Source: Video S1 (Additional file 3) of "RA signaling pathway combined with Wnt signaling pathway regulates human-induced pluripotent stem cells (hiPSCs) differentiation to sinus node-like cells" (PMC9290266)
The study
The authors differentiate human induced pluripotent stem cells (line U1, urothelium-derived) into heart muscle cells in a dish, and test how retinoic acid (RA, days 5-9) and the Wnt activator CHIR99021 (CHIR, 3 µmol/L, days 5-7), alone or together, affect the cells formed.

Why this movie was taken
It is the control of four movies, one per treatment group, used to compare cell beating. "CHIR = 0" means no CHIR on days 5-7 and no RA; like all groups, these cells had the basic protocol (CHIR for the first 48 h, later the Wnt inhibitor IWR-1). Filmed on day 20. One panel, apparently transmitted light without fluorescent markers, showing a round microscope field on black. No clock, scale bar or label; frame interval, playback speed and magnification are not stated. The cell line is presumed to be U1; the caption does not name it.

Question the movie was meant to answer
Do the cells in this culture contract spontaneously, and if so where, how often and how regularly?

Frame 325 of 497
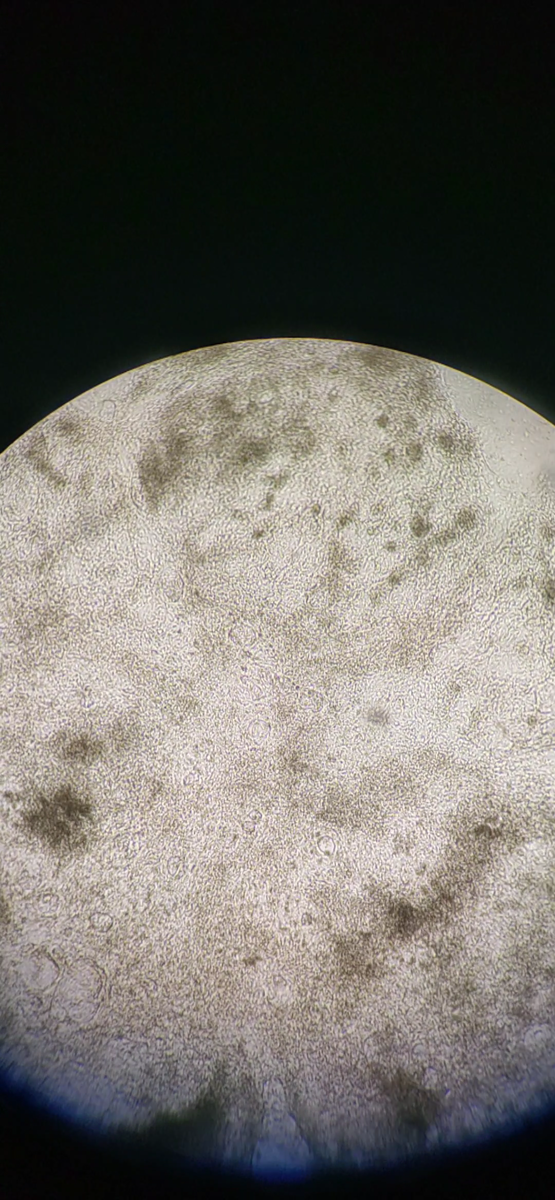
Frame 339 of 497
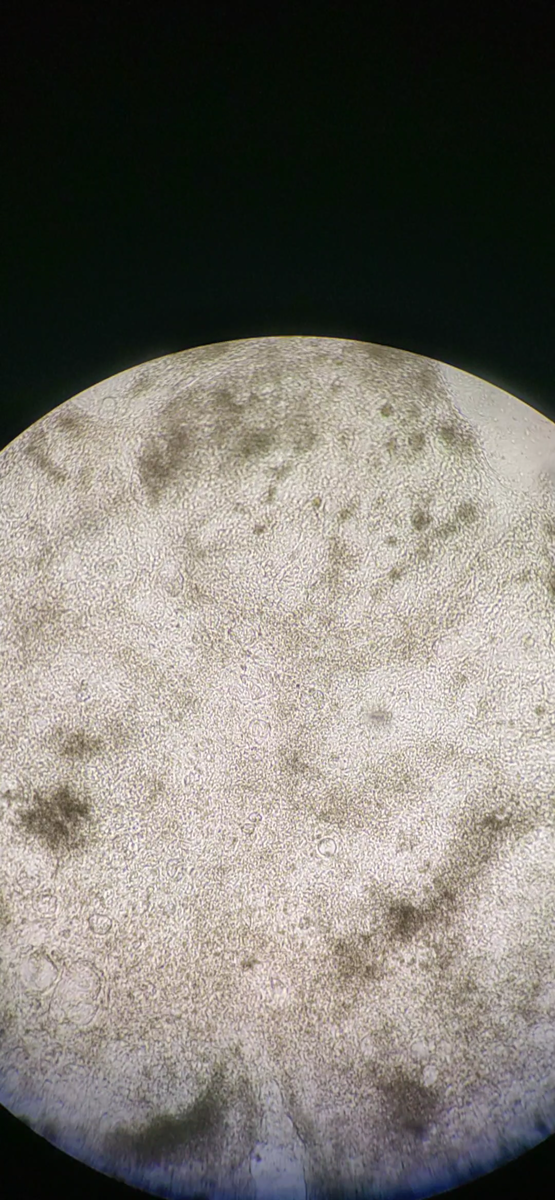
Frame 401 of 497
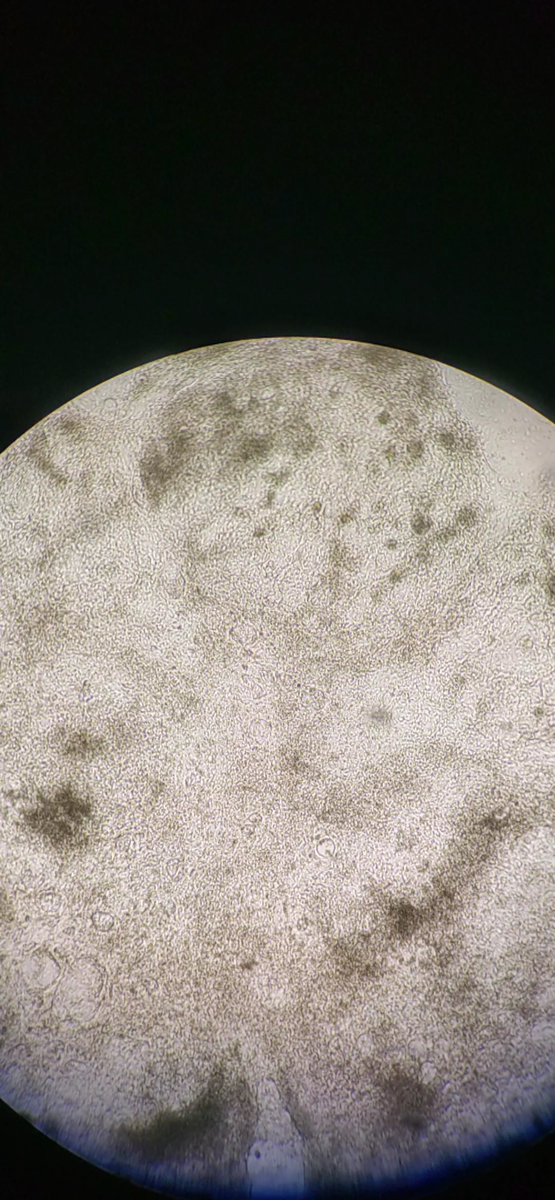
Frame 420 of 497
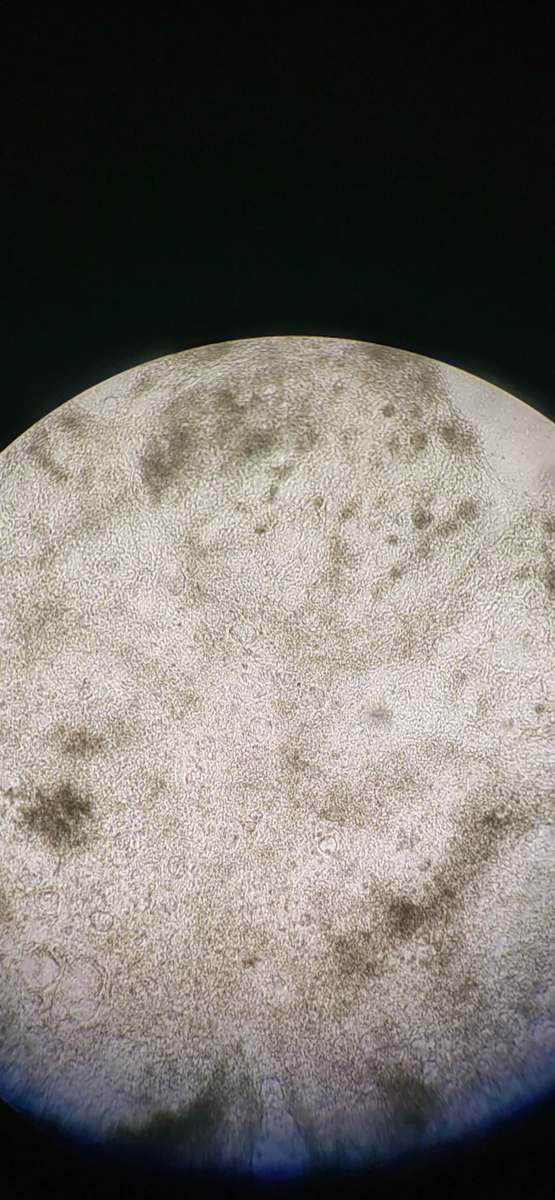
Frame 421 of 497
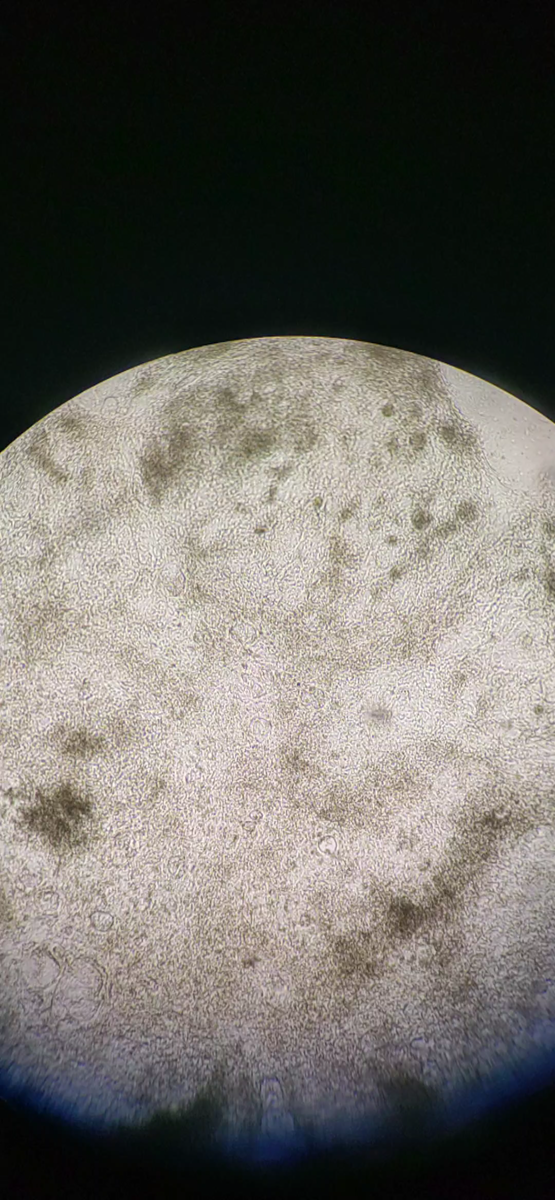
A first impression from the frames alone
The rhythm may even out because one of two interleaved series of beats slips later, while the other carries on. Shown by the pull times in the notes: taking every second pull gives two series. Series A (56, 110, 164, 217, 271, 325, 381, 436, 491) has steps of 54, 54, 53, 54, 54, 56, 55, 55. Series B (26, 80, 134, 187, 242, 295, 353, 409, 464) has steps of 54, 54, 53, 55, 53, 58, 56, 55. The alternation ends when the B beat expected near 349 arrives at 353, after which both series repeat every 55-56 frames. Series A lengthens by only 1-2 frames. Inference: a general change in one pacemaker would be expected to shift both series alike. A one-time delay in alternate beats fits a changed route or latency for those beats, or two coupled sources that slip in relative phase. Caution: pull times are good to about one frame and there is only one transition, so gradual convergence to a stable rhythm is also possible.

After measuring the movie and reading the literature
Every second heartbeat slips later and changes direction
In one dish of stem-cell-derived heart muscle that beats in alternating long and short gaps, every second beat suddenly came later from one beat on and one small area then moved sideways instead of up and down on those beats, so the rhythm looked even in the lower part of the field but not in the upper part.

This rests on one transition in one movie, with three B beats and three A beats after it. The test that would show the cause, voltage or calcium mapping across a second transition, cannot be run on these files.

The tissue beats in pairs: long gap, short gap. The first reader proposed that series B slipped late once while A carried on. Sub-frame tracking confirms the slip. At the ridge tip B takes one step of 57.7 frames where 53.8 was usual, then 55.5-55.6; A goes directly to 55.6, also in the uncorrected signal. Over 72 patches, B's one-off slip is median 1.08 frames and A's 0.03.

Three parts of the reading need narrowing. A is not untouched: it lengthens by about 1.6 frames from its next beat, as B does, so the series are coupled. The rhythm does not even out everywhere: the mid and upper field still alternate, about 25 against 30 frames. And a small drift came first, although its extrapolation predicts 24.5 frames where 28.1 occurred.

The slip depends on place, from about half a frame at upper left to about three at the bottom. A timing fault in the file would not do this. On the same beat, movement on B beats turns by more than 20 degrees in 8 of 77 patches, all in one lower-centre block, against 1 of 77 for A. At its centre the vertical range falls from over 8 px to under 3, while the horizontal range rises; total excursion falls only from about 10 to 8 px. So the area does not stop pulling, as I first thought; it is pulled in another direction. Raw signals agree, so the motion reference is not the cause.

Inference: B waves changed direction or entry point, probably coming more from the left. The fitted mean direction goes from 73 to 63 degrees, but the intervals overlap. Where B starts, why it changed, and whether block outside the view or re-entry is involved are untested. Movement can also be passive. A camera jolt at 338-343 precedes the late beat; similar jolts did nothing. The last two-beat step is one frame short, while the camera moved.

None of three treated dishes shows sustained alternation or a step; they are not replicates.

The source paper uses the movies for beat frequency only (Figs 1, 2, 4, 5 opened). Nearest is PMC9541716, where origin and direction switch in mouse cultures. New here is a switch confined to every second beat: a new case of a known kind.

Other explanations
1. Timestamp gap or frame-rate change: rejected, <0.03. B's slip differs by place and A has no one-off slip across the same frames; A transit ratio is 0.985 +/- 0.002 just after and 0.973 +/- 0.003 next, not the 1.03 a faster frame rate would give. The five near-duplicate frame pairs (starting at 4, 115, 261, 267, 473) lie outside 325-353.
2. Artefact of the motion reference: rejected for timing and for the local change. The reference region itself moves 0.4-2.3 px per beat, but raw signals give the same result.
3. General change in one pacemaker only: about 0.08. Explains the shared lengthening, not the B-only slip or axis change.
4. Smooth convergence: about 0.05. A drift exists, but predicts 24.55 frames where 28.06 was seen, and the upper field does not converge.
5. Interval-dependent conduction in one fixed route: about 0.12. The same preceding interval (29.7) is followed by about 24 before and 28.1 at the switch; B follows the shorter gap yet crosses faster. A changed rule remains possible.
6. Local failure of the lower-centre area on B beats: about 0.1. Vertical range falls, but horizontal range rises and 2D excursion is 0.80-1.07 of before in the three patches.
7. Mechanical jolt as trigger: about 0.1, compatible with the main reading. Jolt at 338-343; similar ones at 163, 220, 427, 466 changed nothing.
8. Two coupled sources versus re-entry/echo: not separable here.

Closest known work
Nearest: PMC9541716 (opened, passages): mouse cardiomyocyte cultures on electrode arrays; site of origin switches often and activation direction changes abruptly. Same: abrupt direction change linked to intervals. Left as new: the change affects only every second beat (3 of 3 B beats, none of the A beats), in a human iPSC sheet, and makes the rhythm look even in part of the field.
PMC4452796 (opened, passages): neonatal rat monolayers with shifting initiation sites and some re-entry; no interleaved series in passages read.
PMC12900431 (opened, passages): phase resetting of human iPSC heart-cell spheroids and a parasystole model giving bigeminy; no spatial path change.
PMC9135279 (opened, passages): software for pacemaker translocation on electrode arrays.
PMC3390356 (abstract opening only): cycle-length oscillation and alternans; a lead.

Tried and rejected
Local drop-out of contraction on B beats (my first draft): contradicted by 2D excursion and withdrawn. Activation maps from fastest movement flip between contraction and relaxation; the 'transit spread 30.8' in a check carries the same flips, so only ratios are used. Circle-edge tracking was too noisy for correction. Some patches track poorly or have low amplitude; in a check several give A->B near 30, a parity error, and those at the lower left were excluded by amplitude or match limits. First pass on other movies was spoiled by handling, repeated trimmed. First grid-tracking call returned nothing.

